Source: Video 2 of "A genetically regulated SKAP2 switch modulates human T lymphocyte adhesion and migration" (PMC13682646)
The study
The authors use CRISPR-Cas9 to remove SKAP1, SKAP2 or both from primary human CD4+ T cells, and compare how the cells adhere and move, with and without the chemoattractant SDF-1.

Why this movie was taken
It is one of three movies of basal motility (control, SKAP1-KO, SKAP2-KO); this one shows the SKAP1-KO cells. T cells were activated with anti-CD3/anti-CD28, edited, cultured for 7 days in total, then embedded in a 3D bovine collagen I gel (1.5 mg/ml) in a chemotaxis chamber and left overnight. "Basal" is taken to mean no SDF-1 added. Single panel, transmitted light, greyscale, no fluorescent marker; the small dark or bright bodies are unlabelled, and the gel itself is not stained. Images every 40 s for 1 h, played at 7 frames per second (280x). No clock is printed. Scale bar 100 µm.

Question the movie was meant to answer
How much, and in what way, do T cells lacking SKAP1 move in a collagen gel without added chemoattractant?

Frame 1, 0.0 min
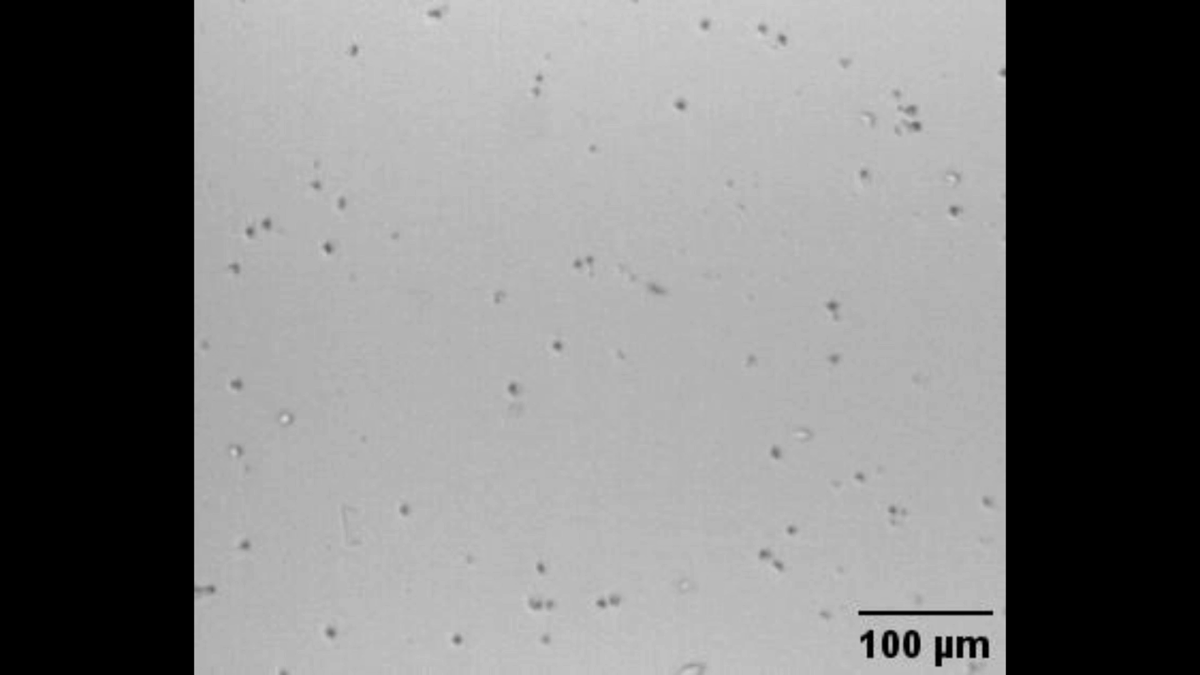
These are activated human CD4+ T cells lacking SKAP1, scattered through a three-dimensional mesh of collagen I. T cells usually cross such gels by amoeboid crawling: actin pushes out a leading edge, myosin II contracts the rear uropod, and the cell squeezes through pores without digesting the fibres. In other work, SKAP1, with its partner ADAP, links T-cell receptor and chemokine receptor signals to RIAM and Rap1, which activate integrins such as LFA-1. Collagen is not an LFA-1 ligand, and leukocytes can migrate in 3D with little integrin adhesion, so losing SKAP1 need not stop them. The experiment asks how much movement remains without added SDF-1, when polarity must arise from within the cell or from local cues.

At the start, most cells are compact, about 10 µm across, with no obvious leading edge or uropod at this resolution. A few look elongated, notably one near the centre of the field, which may be polarized. Many cells lie alone; others sit in pairs or small groups, which could be contacts, recent divisions or cells overlapping in depth. Pale or ring-like bodies are probably cells at other depths, though some may be dead. Rounded cells may be resting or between steps, so one frame cannot show which are motile.

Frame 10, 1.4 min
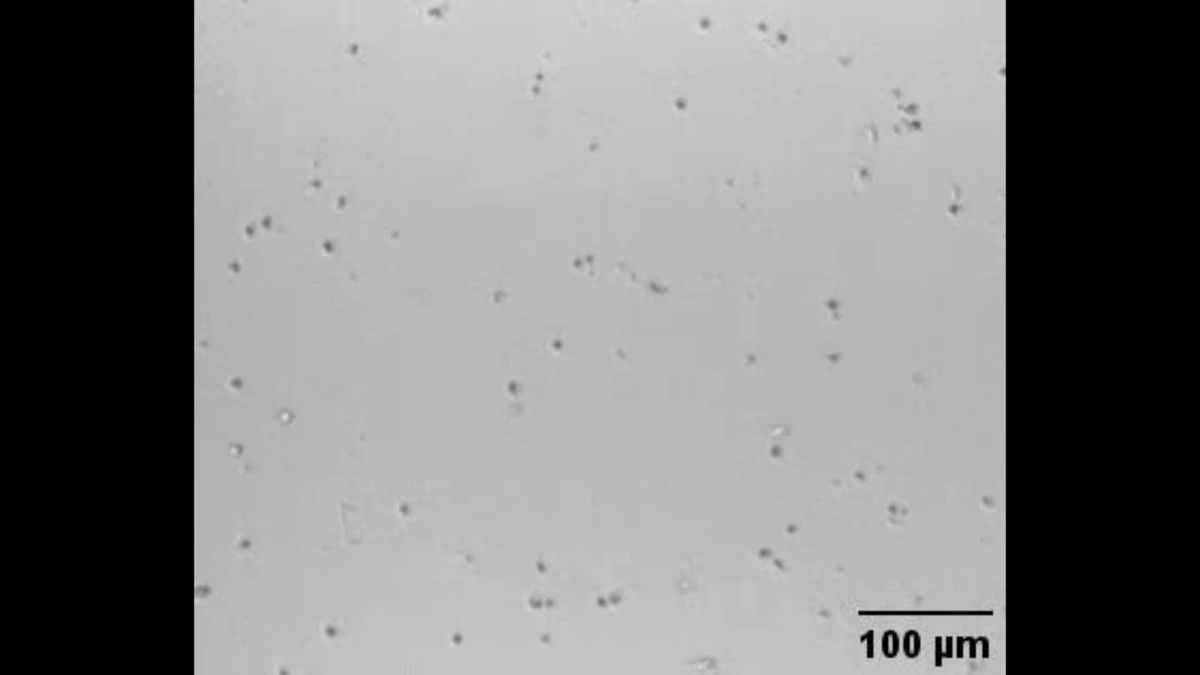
A minority of the SKAP1-lacking cells are crawling without added SDF-1, while most stay put. Four pale cells each advance roughly 10-18 µm, changing shape as they go. The fastest approaches a compact dark cell at about 12 µm/min, within the range reported for T cells in collagen. Another starts as a round, ring-like body and stretches toward its dark neighbour. Their headings differ, as expected if each cell sets its own polarity, although four cells over two imaging steps cannot establish randomness. Actin-driven protrusion and rear contraction probably power these moves, so SKAP1 is not strictly required for them.

These movers correct the earlier suspicion about pale bodies: at least these are live and motile, though another bright ring stays still. The elongated central cell has not advanced, so its shape alone was poor evidence of migration. Most compact dark cells hold position apart from a slight shift of the whole field; they may be pausing, non-motile or dead.

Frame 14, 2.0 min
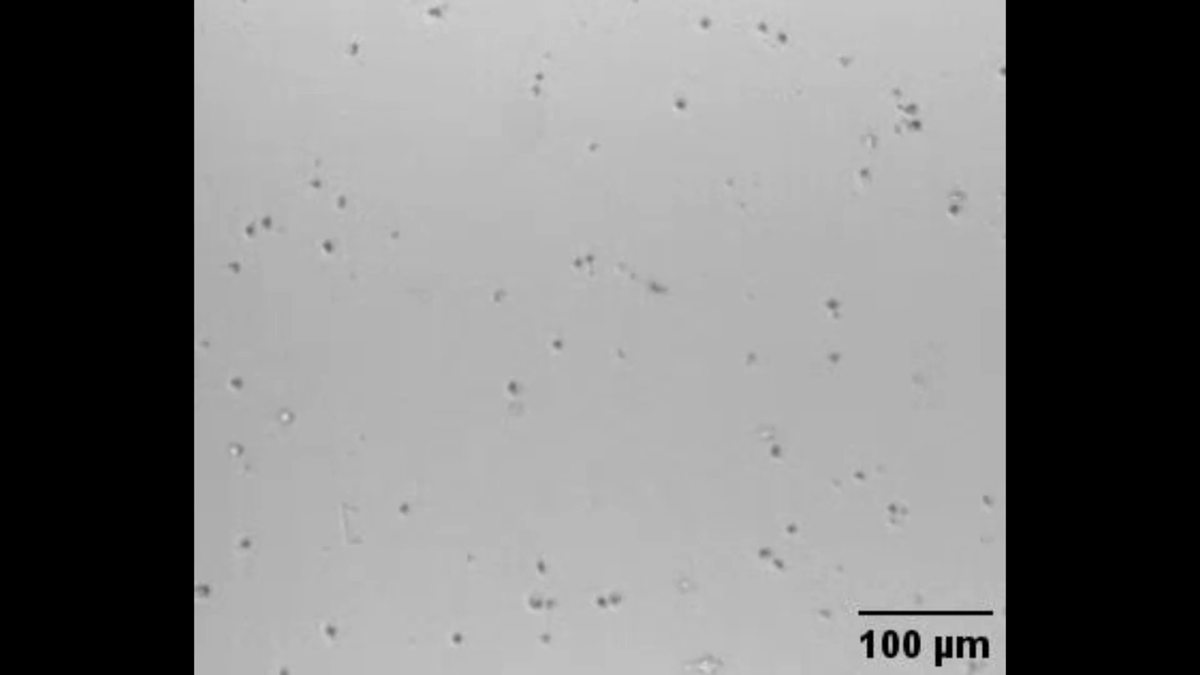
The crawling cells seem to be in the shortening part of their step: three pale cells that were stretched at 1.4 min are now rounder and ring-like. One, beside a compact dark cell in the lower right half of the field, still shifts its centre about 10 µm sideways in 40 s, while another, in the upper right, advances about 6 µm toward the dark cell below it. The third, far right, broadens next to its dark neighbour with little net movement, so its earlier stretch produced no sustained advance. Contact cannot be confirmed, as the two may lie at different depths.

Myosin II probably pulls the rear up after actin-driven extension, which would mean this cycle still runs without SKAP1. A cell turning along the optical axis would also look rounder, and one interval cannot separate the two.

The compact dark cells and the bright ring-like cells on the left hold position, so movement remains confined to a minority.

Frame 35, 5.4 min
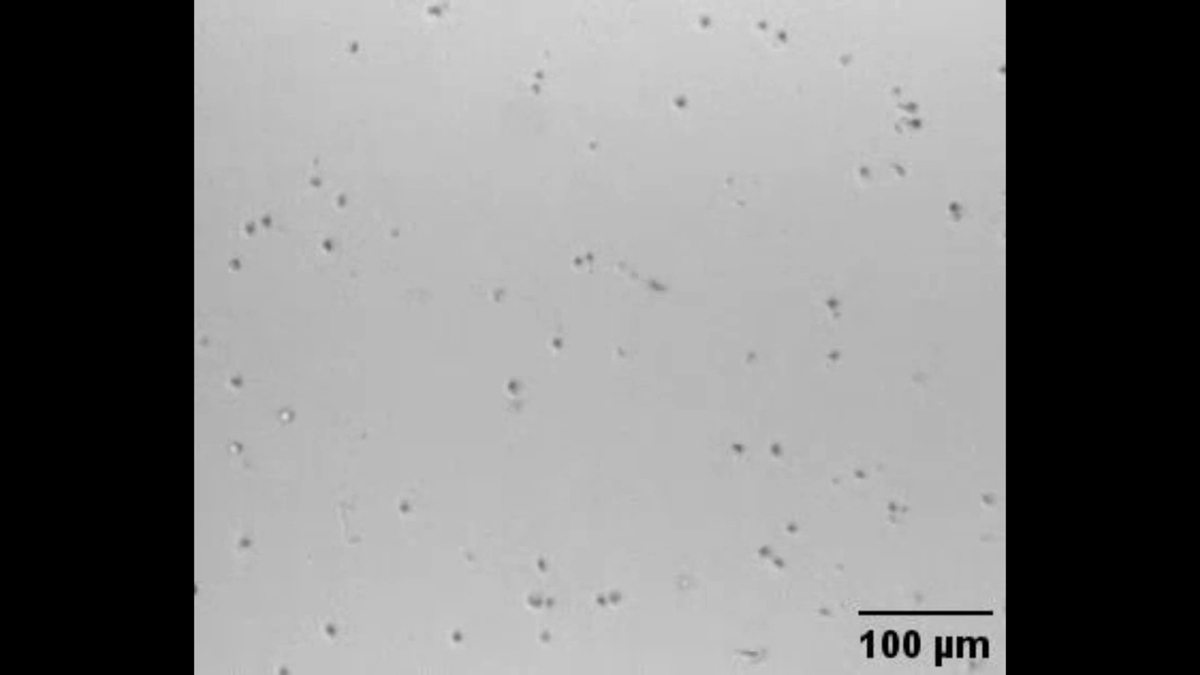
The motile minority keeps crawling, and its members are switching between elongated and rounded states. The pale cell in the lower right half moves away from its dark neighbour, stretching and then rounding, for a net 20 µm or so. By the last two images it is compact, dark and nearly stationary, showing that dark, round cells can be paused migrants; a change of depth could add to the darkening.

The upper right cell skirts its dark neighbour and continues for about 25 µm, so it was probably not drawn to it. Another crawls roughly 28 µm along the bottom. These net speeds of 6-9 µm/min suggest that SKAP1 loss leaves protrusion and contraction working in these cells. The far-right pale cell becomes indistinguishable from its dark neighbour, through contact or overlap in depth.

At the lower left edge, a dark cell changes shape almost in place, then slips out of the field, showing that some dark cells can start moving. Most others remain stationary.

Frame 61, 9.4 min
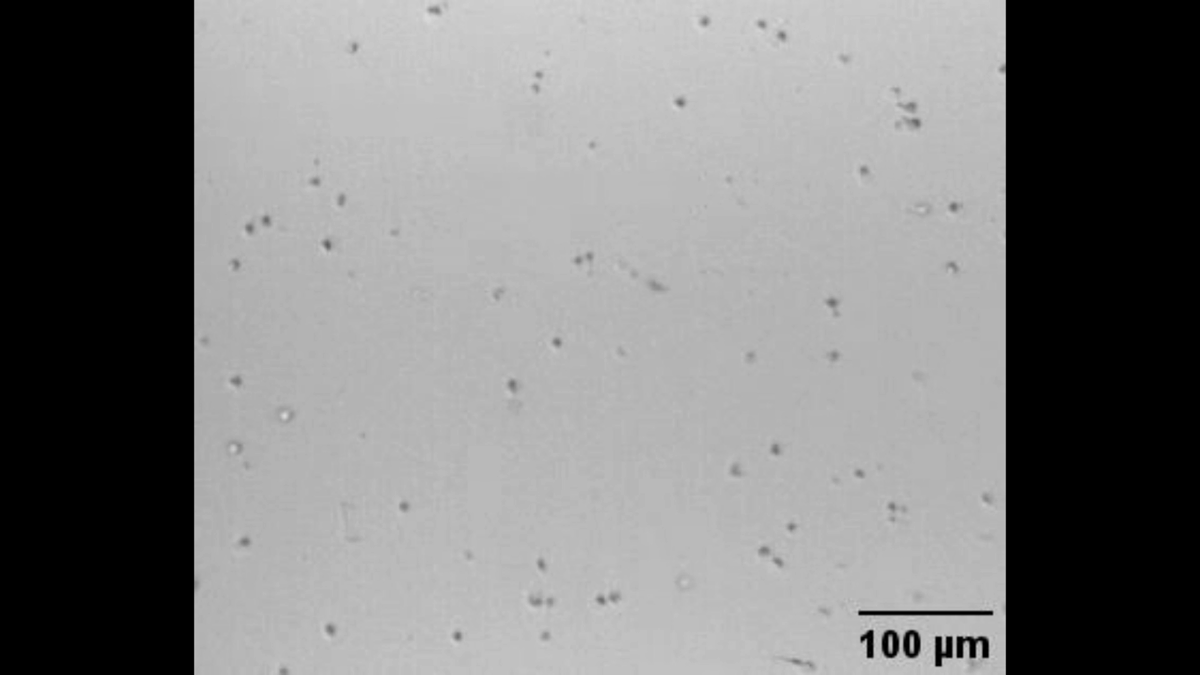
The motile SKAP1-lacking cells keep crawling, changing direction and letting go of neighbours. The far-right pair separates: one cell stays, while the other, presumably the earlier pale migrant, leaves and travels about 40 µm, so their meeting was a passing contact or an overlap in depth. The paused dark cell in the lower right half restarts, moves toward its neighbour, then stretches away and turns paler. This supports the idea that it was resting, and shows appearance changing with the motility cycle.

The upper right pale cell covers about 33 µm and bends toward another dark cell. Turning without added SDF-1 probably reflects a re-formed actin front or pore geometry; attraction cannot be judged yet. Along the bottom, a migrant advances about 33 µm and ends roughly 30 µm long, with a thin tail that may be a rear awaiting myosin-driven retraction.

Net speeds remain near 8-10 µm/min; the simultaneous halt of all movers at the start is probably a repeated frame. Most other cells stay put.

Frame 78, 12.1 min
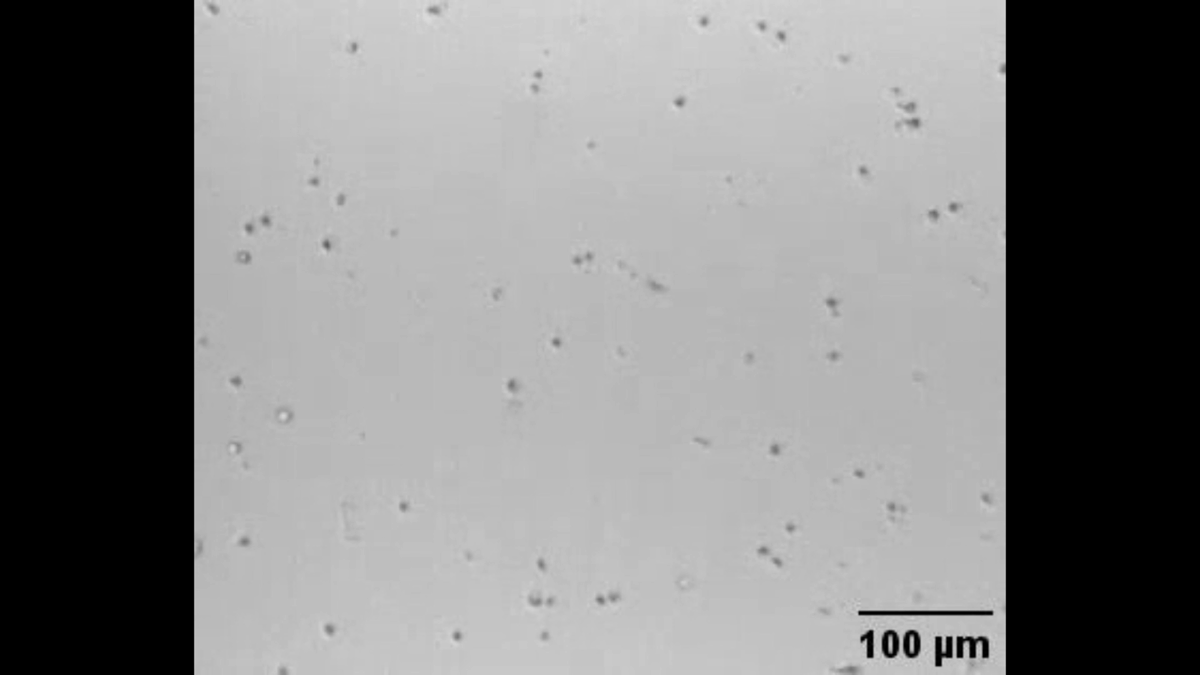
The motile SKAP1-lacking cells show the pause-and-run cycle in both directions, and one inactive-looking cell joins in. The lower right migrant briefly rounds up and darkens closer to its neighbour, then turns thin and pale and runs off, ending about 26 µm from where it was at 9.4 min, near 10 µm/min. The upper right cell does the reverse: it stretches toward the dark cell beside it, then halts about 14 µm short of its centre, compact and dark. Stopping there could reflect contact, a narrow pore or an ordinary pause, so attraction remains unproven.

Below it, the far-right migrant that had recently left its neighbour turns from compact and dark to pale and slender as it advances about 17 µm. On the left, a cell that sat dark and still turns ring-like and shifts about 8 µm, so the resting pool probably contains cells able to repolarize, although a depth change could contribute to its new look. The bottom migrant keeps its heading along the field's edge, while other cells enter at the upper and lower left. Most remain stationary.

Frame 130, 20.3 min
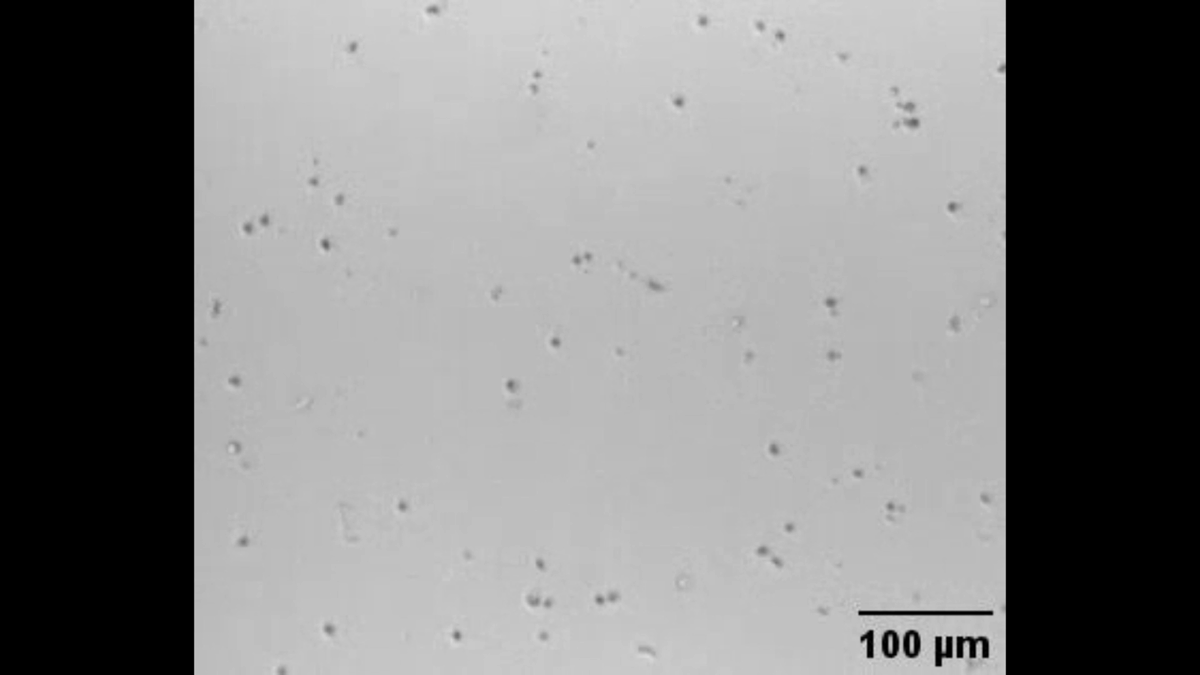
The motile SKAP1-lacking cells hold long runs without SDF-1, and two cells that had looked inactive begin to crawl. The bright ring-like cell on the left, still through 18.9 min, turns thin and pale and shifts about 15 µm by 20.3 min. It was therefore a resting live cell, and starting so abruptly probably means it formed an actin-rich front from internal cues. Its neighbour nearer the left edge, which had begun to shift, ends about 43 µm away, alternating between ring-like, stretched and compact.

The upper right cell's halt was brief: by 13.5 min it is leaving its neighbour, and it runs about 70 µm, arguing against lasting attraction or adhesion. On the way it comes side by side with the far-right migrant at 17.5-18.3 min; they then part on different courses, so a meeting between two moving cells does not hold them either. The lower right migrant covers about 95 µm, first straight and then curving. Both average 9-12 µm/min, so cells without SKAP1 can sustain polarity as well as speed, though only the control movie can show whether either is reduced.

One new migrant crawls in along the bottom as others leave the field. Most cells remain stationary.

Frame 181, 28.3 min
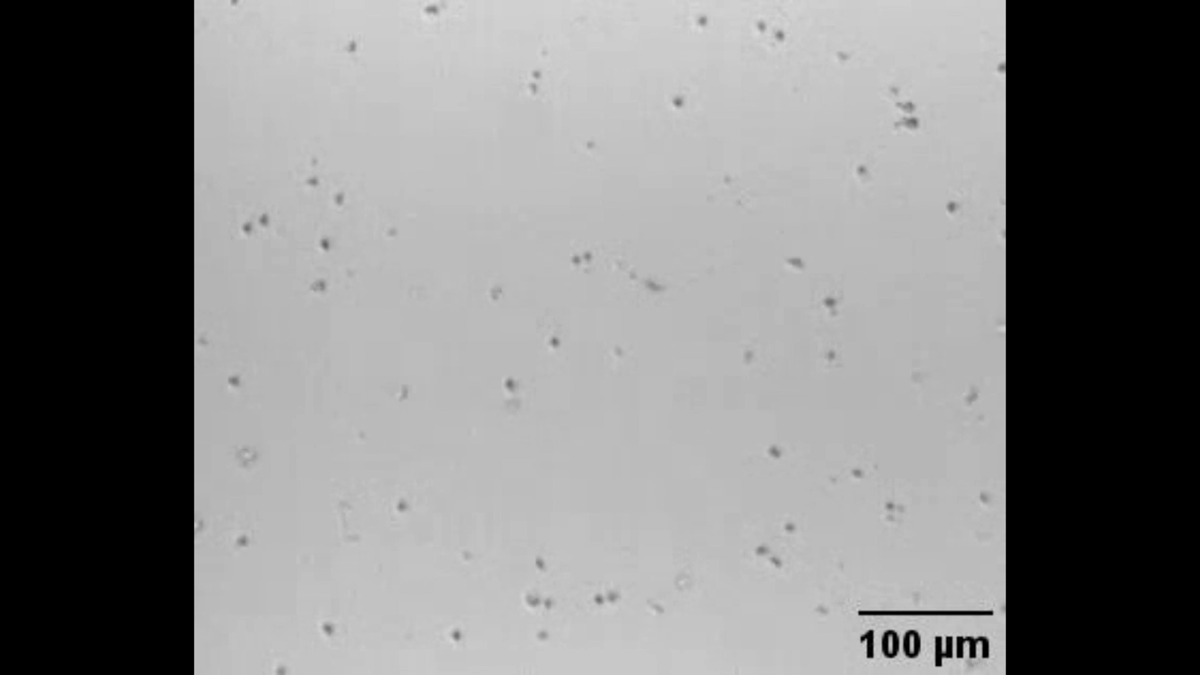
The motile SKAP1-lacking cells explore by both straight runs and sharp turns, still without added SDF-1. On the left, the thin pale cell that had recently started and a dark migrant above it each travel about 75 µm on steady headings, at 9-10 µm/min, so they sustain polarity. The bottom migrant instead crawls up to a pair of stationary dark cells, passes beside or over them, then doubles back: it covers roughly 100 µm of path but only about 33 µm net, so net displacement can hide the speed of a turning cell.

A large bright cell enters at the left edge, pauses close to a dark cell, then reverses and almost leaves. Brief contact, a narrow pore or a spontaneous switch of the actin front could explain the reversal; none of these encounters holds the migrants.

The last bright ring-like cell on the left, still through 25.7 min, becomes irregular and shifts about 10 µm, perhaps starting to move, though blebbing or a depth change is possible. Most cells remain stationary.

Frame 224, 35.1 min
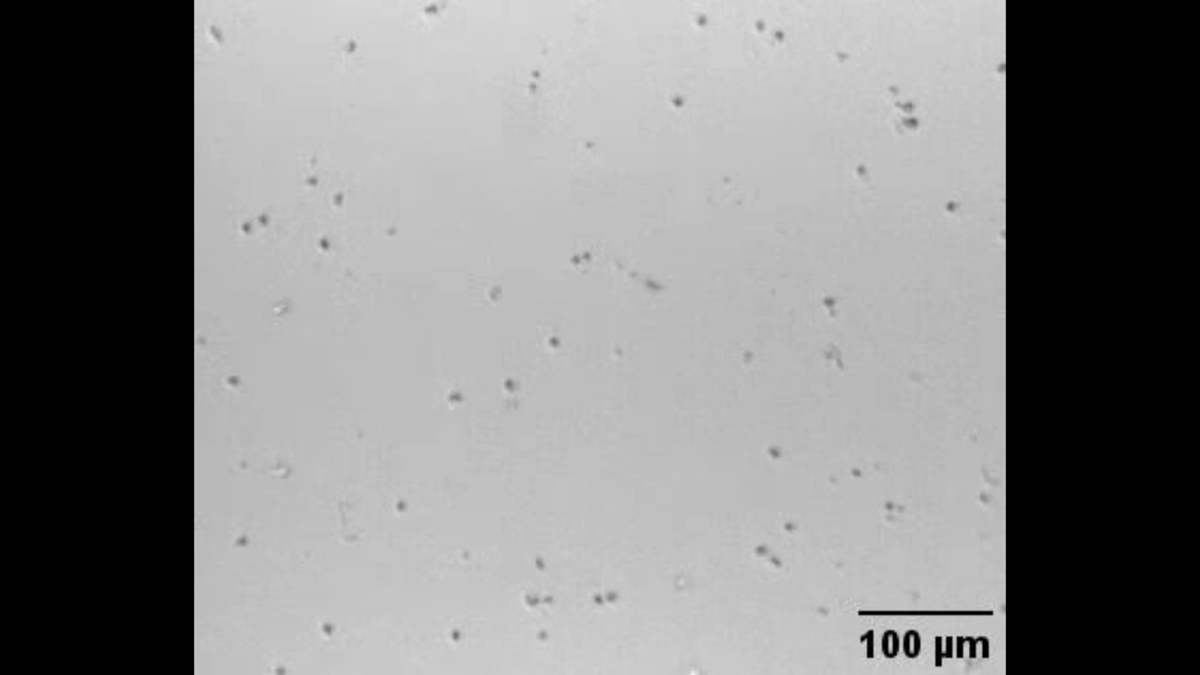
The last bright ring-like cell on the left starts to migrate, settling the earlier doubt about blebbing. By 30.6 min it stretches into a spindle, crawls forward, then curves back, ending about 32 µm from where it had rested. Both resting bright ring-like cells in that region have therefore proved alive and able to polarize without SKAP1 or added SDF-1.

On the right, the migrant that began beside the dark cell in the lower right half has kept crawling throughout. It now reaches a stationary dark cell, passes beside or over it by 32.9 min, then thins into the gap and arrives at a second dark cell, covering about 65 µm at about 10 µm/min. The thinning could be a squeeze through a narrow pore. It slips past the first neighbour without a lasting stop, but whether the second holds it cannot be judged yet.

On the left, one crawler arcs while changing from pale to compact and dark, and another turns ring-like and reverses, probably by re-forming its actin front. The bottom migrant leaves the field and a new cell enters at upper left. Most cells remain stationary.

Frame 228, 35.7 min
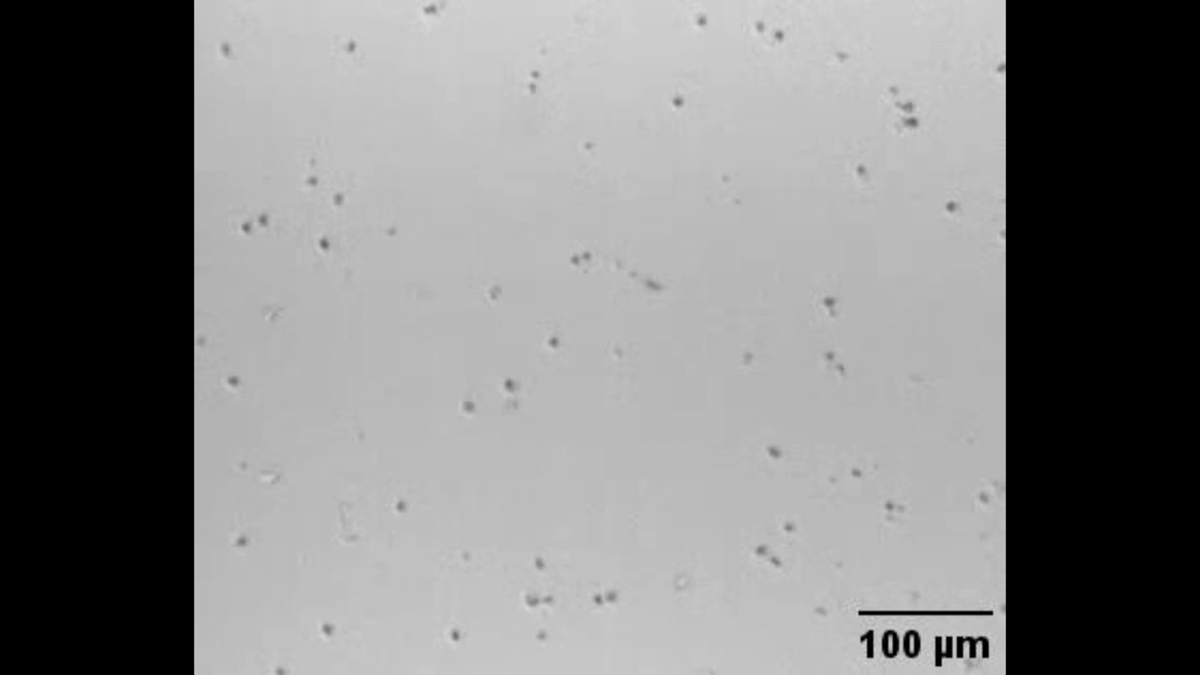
The motile SKAP1-lacking cells complete another step, and some move while looking compact. Left of centre, a dark cell, probably the crawler that recently arced and darkened, advances about 12 µm toward a stationary neighbour and is compact before and after. Dark, round cells are therefore not always paused, although it could have stretched and contracted between images. The upper-left newcomer also moves about 13 µm, shortening from elongated to compact and dark, as expected if myosin II is pulling up its rear. Two pale cells on the left each advance about 9 µm.

On the right, the long-running migrant changes from pale and irregular to compact and dark beside the second dark cell, their centres about 13 µm apart. This resembles its pausing neighbours earlier; contact, a narrow pore or an ordinary pause could explain it, and one step cannot show whether it is held. Near the right edge, a pale cell shortens against its dark neighbour. Most other cells remain stationary.

